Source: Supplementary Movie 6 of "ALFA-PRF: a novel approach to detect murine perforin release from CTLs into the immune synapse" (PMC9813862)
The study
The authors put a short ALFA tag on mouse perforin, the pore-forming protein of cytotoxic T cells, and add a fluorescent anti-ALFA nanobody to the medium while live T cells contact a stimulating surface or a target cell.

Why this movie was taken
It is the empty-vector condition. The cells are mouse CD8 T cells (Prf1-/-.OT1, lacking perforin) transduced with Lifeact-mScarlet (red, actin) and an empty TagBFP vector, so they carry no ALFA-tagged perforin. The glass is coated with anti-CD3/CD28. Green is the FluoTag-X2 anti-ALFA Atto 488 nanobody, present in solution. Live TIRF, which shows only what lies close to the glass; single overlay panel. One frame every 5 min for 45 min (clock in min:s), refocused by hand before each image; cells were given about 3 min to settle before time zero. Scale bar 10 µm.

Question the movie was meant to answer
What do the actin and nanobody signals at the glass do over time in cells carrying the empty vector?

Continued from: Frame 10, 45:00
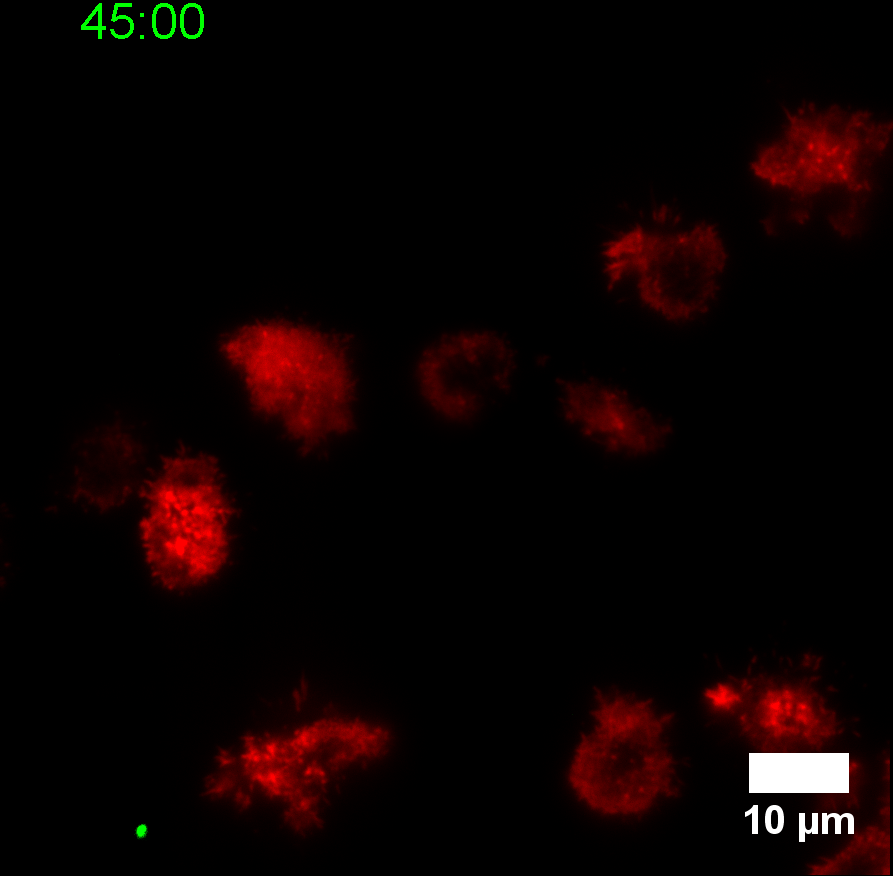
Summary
CD8 T cells read anti-CD3/CD28 on the glass as a target and build synapses. Receptor signalling is known to drive actin assembly at a spreading edge and to thin the central cortex where granules can dock [PMC4448150]. At 00:00 only a few cells had engaged: a large one filled with actin and two with actin-poor centres. By 10:00 many more had landed and spread to 10–15 µm. The round cell near the upper edge formed a rim by 10:00 and a wide clearing from 15:00 to 25:00, partly refilled it by 30:00 and mostly by 35:00, then reopened it at 40:00 as its footprint shrank. Other synapses also changed back and forth. The small cell refilled by 05:00, a new cell cleared by 30:00 and refilled by 35:00, and the contact beside the small cell lost its ring at 35:00 but regained it at 40:00. The large cell stayed actin-filled throughout. By 45:00 the population still held rings, filled contacts and frayed, retracting footprints. No nanobody signal built up beneath any cell.

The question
Actin was continually remodelled: cells spread by 10:00, formed rims and rings from 10:00–15:00, and cleared, refilled or loosened out of step until 45:00. Long-lived contacts also dimmed (the large cell by about a quarter after 10:00), which may be partly bleaching. The nanobody signal stayed absent from every contact, including cleared centres, apart from isolated one-pixel specks. Its only clear signal was one compact spot on bare glass, present from 00:00 and probably an aggregate or debris. The movie clearly answers what both signals did at this display setting. In the companion tagged-perforin movie, nanobody clusters appeared beneath cells by 05:00 and exceeded twenty by 20:00, so together they support tag-dependent signal. Limits remain: the movies' display scaling may differ, faint signal could fall below threshold, degranulation is not marked here, and five-minute sampling could miss brief signals.

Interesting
1. Clearing is reversible and unsynchronised (small cell, 00:00–05:00; newest synapse, 30:00–35:00; round cell, 25:00–40:00). In CTLs meeting target cells, actin depletes at about 2 min and returns near 8.5 min [PMC6162341], so refilling is expected; the round cell's clearing lasted longer, at least 10 min, and then reopened. Actin may refill after secretion, or clearing may fail without it. The pattern is fairly certain, its cause is not; membrane lift-off could mimic clearing. Fast TIRF with a membrane dye and a pHluorin granule reporter would test this.

2. The large cell was never seen to clear its centre, while the round cell cleared twice under the same stimulus. Cells may differ in signalling strength or activation state. Confidence in the contrast is high for these two cells, low for the explanation. Calcium or PIP2 reporters, many cells and graded anti-CD3 would test it.

3. The round cell gathered streaked actin into a side lobe by 45:00. This may be symmetry breaking, as a synapse shifts toward a motile contact. Confidence is low, from one cell at the end. Longer imaging, cell tracking and inhibition of Arp2/3 or myosin II would show whether the lobe leads migration.

